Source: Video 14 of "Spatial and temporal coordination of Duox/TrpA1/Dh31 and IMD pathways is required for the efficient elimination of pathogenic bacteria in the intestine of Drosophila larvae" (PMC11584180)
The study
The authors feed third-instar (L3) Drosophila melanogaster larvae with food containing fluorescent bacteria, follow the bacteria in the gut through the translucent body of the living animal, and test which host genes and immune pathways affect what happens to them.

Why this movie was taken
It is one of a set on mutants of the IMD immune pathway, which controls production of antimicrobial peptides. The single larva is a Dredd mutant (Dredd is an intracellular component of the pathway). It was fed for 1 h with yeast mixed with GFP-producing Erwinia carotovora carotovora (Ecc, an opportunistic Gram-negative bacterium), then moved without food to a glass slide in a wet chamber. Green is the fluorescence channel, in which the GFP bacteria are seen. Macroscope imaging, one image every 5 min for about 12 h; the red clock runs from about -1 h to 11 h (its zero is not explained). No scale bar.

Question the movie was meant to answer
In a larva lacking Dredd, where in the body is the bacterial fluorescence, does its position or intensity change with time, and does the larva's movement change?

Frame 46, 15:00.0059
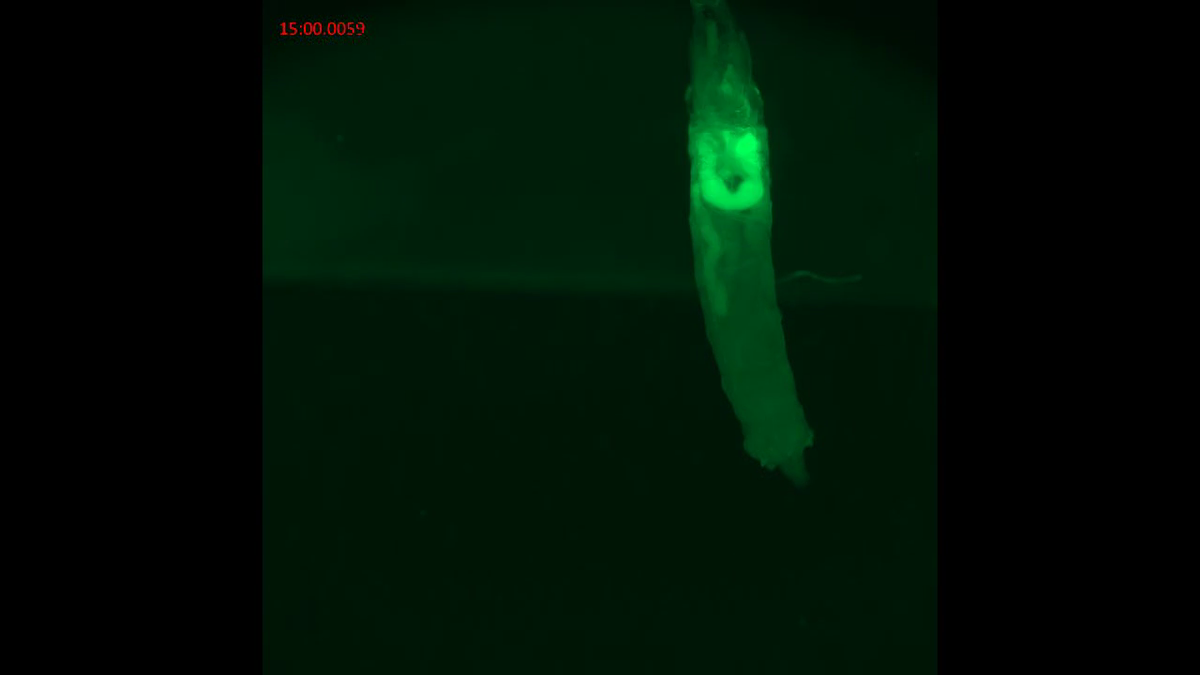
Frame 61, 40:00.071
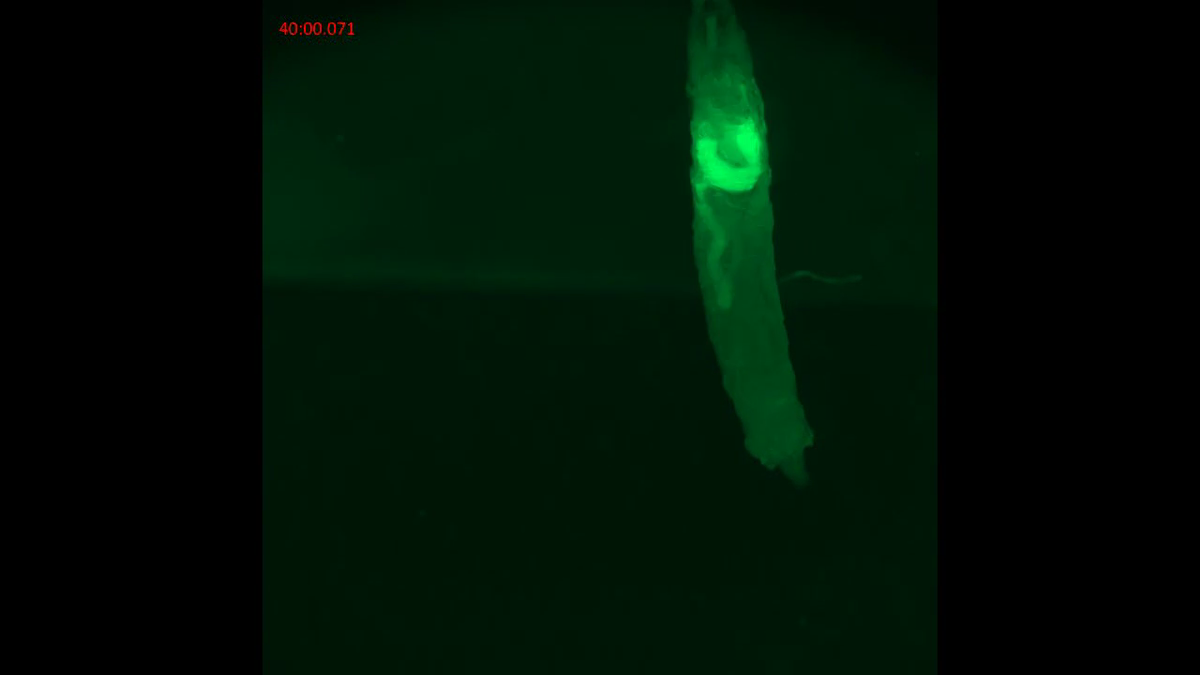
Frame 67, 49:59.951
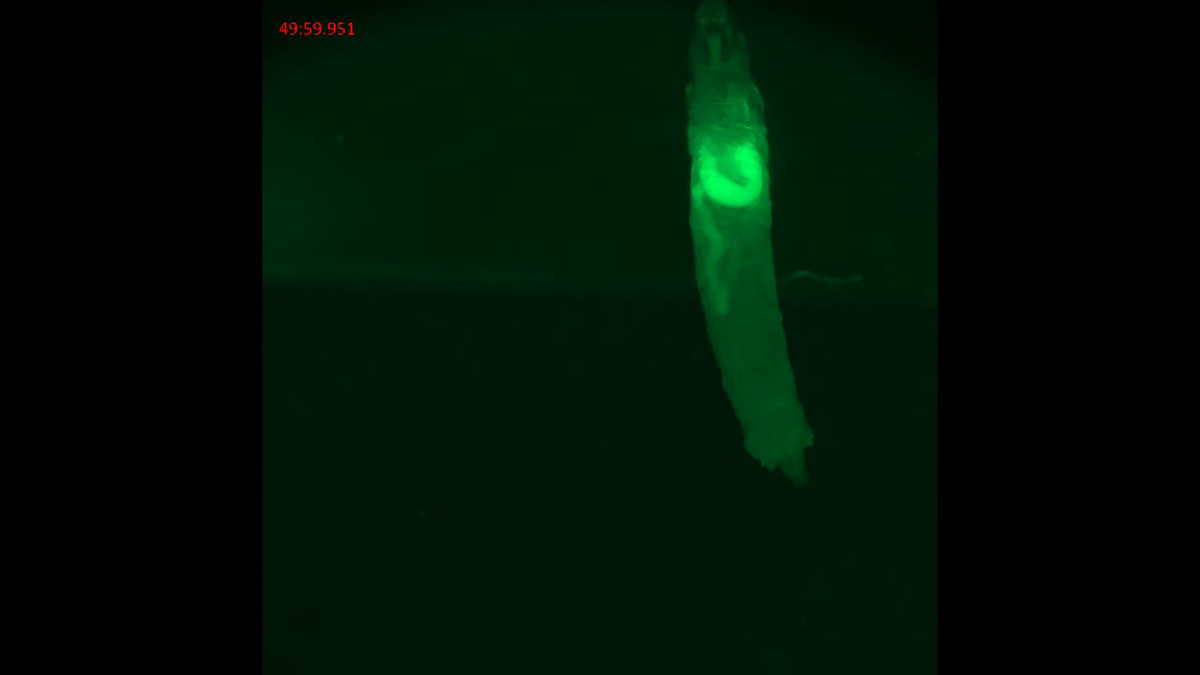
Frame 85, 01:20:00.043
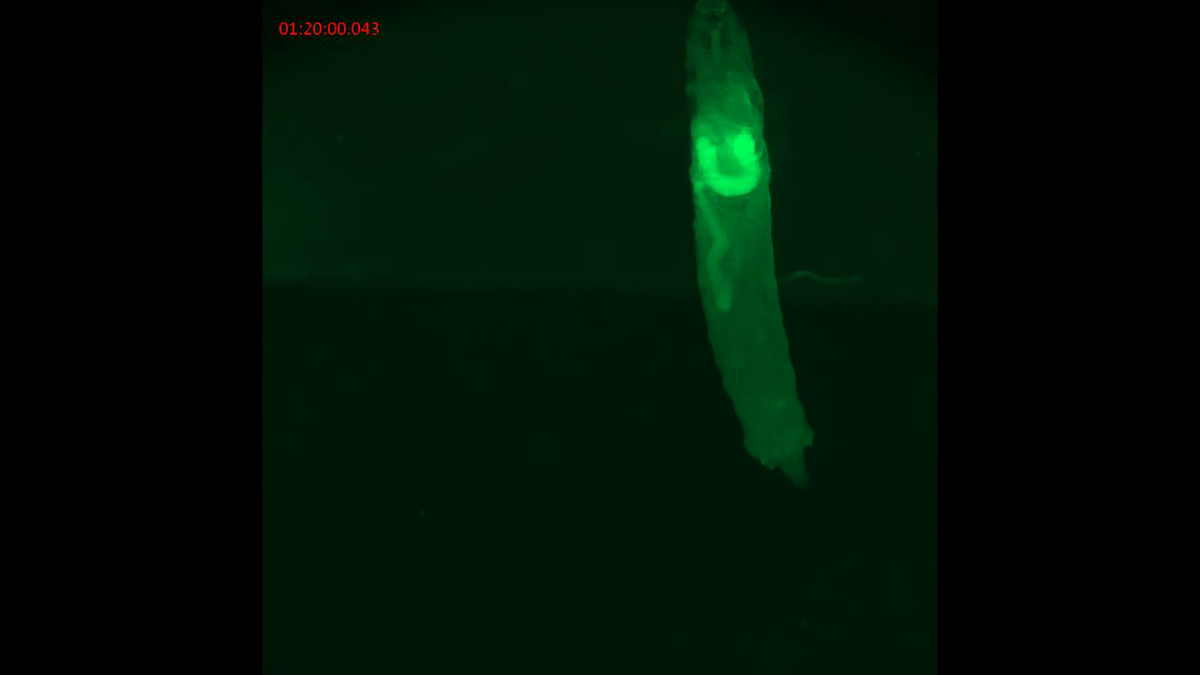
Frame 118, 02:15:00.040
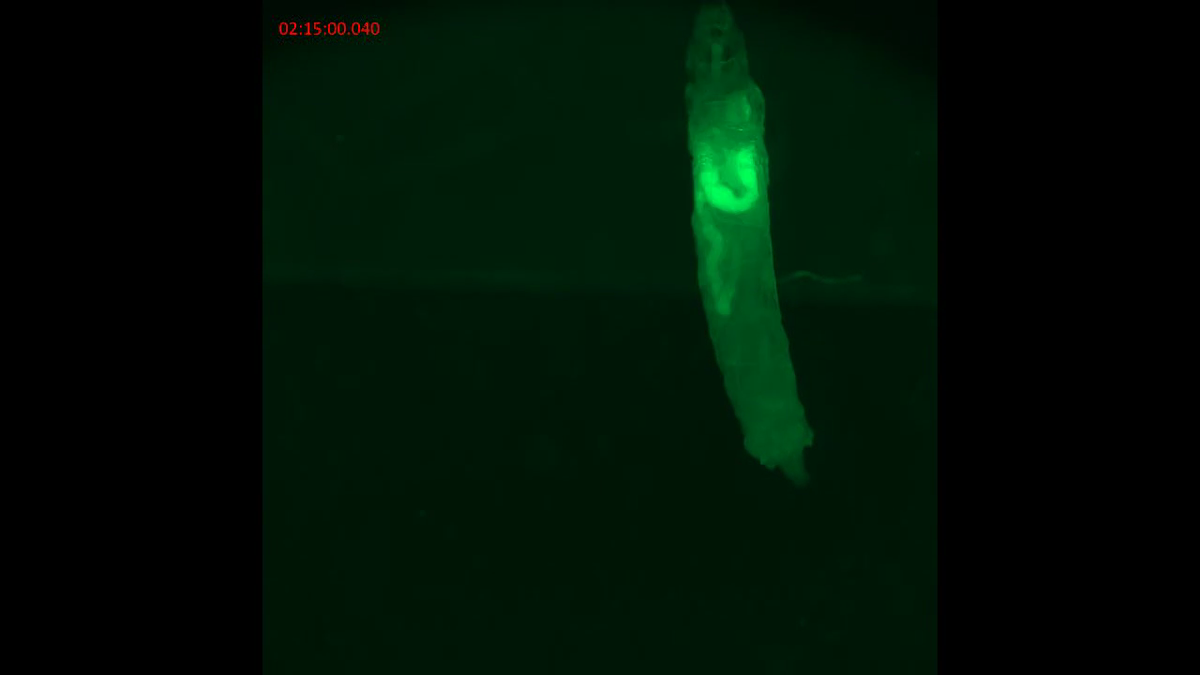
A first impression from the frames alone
The trunk brightens for hours, starting before the larva stops moving. The diffuse trunk signal rises from about 0 to 7 h, fastest at about 2 to 3 h 30, while the loop still holds its load and the animal still contracts. Until about 7 h the trunk's gain roughly offsets the loop's loss in the summed signal. There is no moving front along the gut. GFP or bacteria leaking through the gut wall into the haemolymph would fit, and would make barrier failure precede collapse rather than follow it. Rising autofluorescence of stressed fat body or cuticle could look the same. The rise and its order are seen; the leak is inferred.

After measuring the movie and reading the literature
Infected larva's body brightens before it stops moving
In one immune-deficient fly larva with bacteria trapped in its front gut, the green glow of the rear body rose by about 60% over several hours, starting before movement stopped; where that light comes from, the larva's own tissue or a leak from its gut, was not tested.

What would settle the cause is missing: no unfed or unlabelled-Ecc Dredd larva, haemolymph assay, barrier dye or spectral data exist in these files. What follows establishes a rise and its order, not its source.

The Dredd larva brightens behind its bacteria-filled anterior loop. Mean trunk signal goes from 45 grey levels at 0 h to 61 at 3.5 h and 75 at 7 h, with frame noise near 0.5 and a flat background. The fast phase starts near 1.6 h, on a slow rise already present before 0 h. The animal moves strongly to about 3.6 h and is nearly still by 5-6 h, so about half the rise precedes immobility. The body narrows, but summed trunk light still rises 49%.

The order is seen in 2 of 6 larvae opened, and 2 of 3 Ecc-fed IMD mutants. The second is the Rel larva fed Ecc: trunk 37 to 46, tail 24 to 38, starting while it moves. Against generality, the PGRP-LE larva fed Ecc dims after a small early rise. The Rel larva fed Bt brightens threefold, but mainly after movement has fallen. The control fed Ecc shows no lasting rise. The Lp control's posterior boxes are filled by gut bacteria and do not test the point.

Does label leak into the blood? Between 2 and 3.5 h, levels from y 250 to the tail rise 1.22-1.32 times, while those ahead of the loop (y 40-115) stay at 0.90-1.07. In a moving larva, blood should mix forward, so this speaks against a leak. But the head box is noisy, the topmost row rose 1.35 times, and the head does rise after 3.5 h. In the Rel larva the region ahead of the load rose about 9%, and saturation there could hide a loss from the load. The near-constant total, within about 6% to 7.5 h, suits a leak but rests on display values.

I lean to a pre-death change in tissue fluorescence (about 40%), over a leak (30%), geometry or optics (20%) and hidden gut passage (10%). The nearest paper opened reports green autofluorescence rising hours before death in adult flies (PMC10749947); there it continues after death, while here the trunk fades after 8 h, which is evidence against a simple match.

The source paper prints this movie as a montage without remarking on the brightening, and speaks of persistent bacteria, immobility and presumed death.

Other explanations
1. GFP or bacteria leaking into haemolymph, about 30% (raised from 25% on rechecking). FOR: diffuse; trunk gain offsets loop loss to about 6%; the head does rise after 3.5 h, as a slow spread would give; in Video 16 the region ahead of the load also rises, mean 36.4 to 39.8 by 3.5 h; the paper reports dead mutants or severely damaged guts after 8 h. AGAINST: the head and rows y 40-115 lag during the steepest trunk rise, where good mixing in a moving larva would be expected (inference); the head box is noisy (SD 2-4). In Video 16 no load loss is seen during the rise, but about 2,000 pixels there are saturated, so a loss could be hidden. Video 15, a larva that looks like true body-wide spread, is mottled and about 3x, unlike this one; that it is spread is my reading of the picture.
2. Geometry or optics (compaction, thickening, clearing of the body wall), about 20%. FOR: nearly one multiplicative factor, coinciding with a drop in area and a backward shift of the loop. AGAINST: area change about 10%, summed trunk light +49%.
3. Bacteria passing into out-of-focus posterior gut, about 10%. FOR: a tube behind the loop brightens from 0 h and the rear leads before 2 h. AGAINST: in Video 4, posterior gut bacteria show as bright tubes; here the trunk is smooth.
4. Scattered loop light: rejected, since the trunk rises as the loop falls and the tail is as bright.
5. Camera or display drift: rejected, flat background.

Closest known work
Nearest opened: PMC10749947 (passages; review citing Tower et al. 2019, not opened). Same: endogenous green fluorescence of the body rises several hours before death. Differs: adult flies; it continues after death, whereas here it falls. Left as new: a similar-looking rise in an infected larva, in 2 of 6 larvae opened, if the light is endogenous, which is untested.
PMC11584180 (source, opened): same movie, immobility and persistence only.
PMC3720247 and PMC5863043 (abstracts only): blue death-fluorescence wave in C. elegans gut; other colour, organism and form.
PMC8866479 (abstract only): ingested Serratia crosses the adult fly gut into haemolymph within hours; the known form of the leak reading.
PMC7315124 (passages): Ecc15 damages larval gut epithelium; no body-wide fluorescence in those passages.
PMC13489533 (passages): escape from Ecc15, Dredd included; not this.

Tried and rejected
Display or exposure drift (flat background), repeated frames (145 real images counted), shrinkage alone (summed light rises), glare from the loop (opposite sign). Conservation of summed signal was set aside as proof of a leak: display values need not be quantitative across depths. The argument that Video 16's load does not lose light was weakened on rechecking, because about 2,000 of its pixels are saturated. The movement measure was compared with its own late floor and with visibly moving early frames. Seven literature searches gave no larval match.

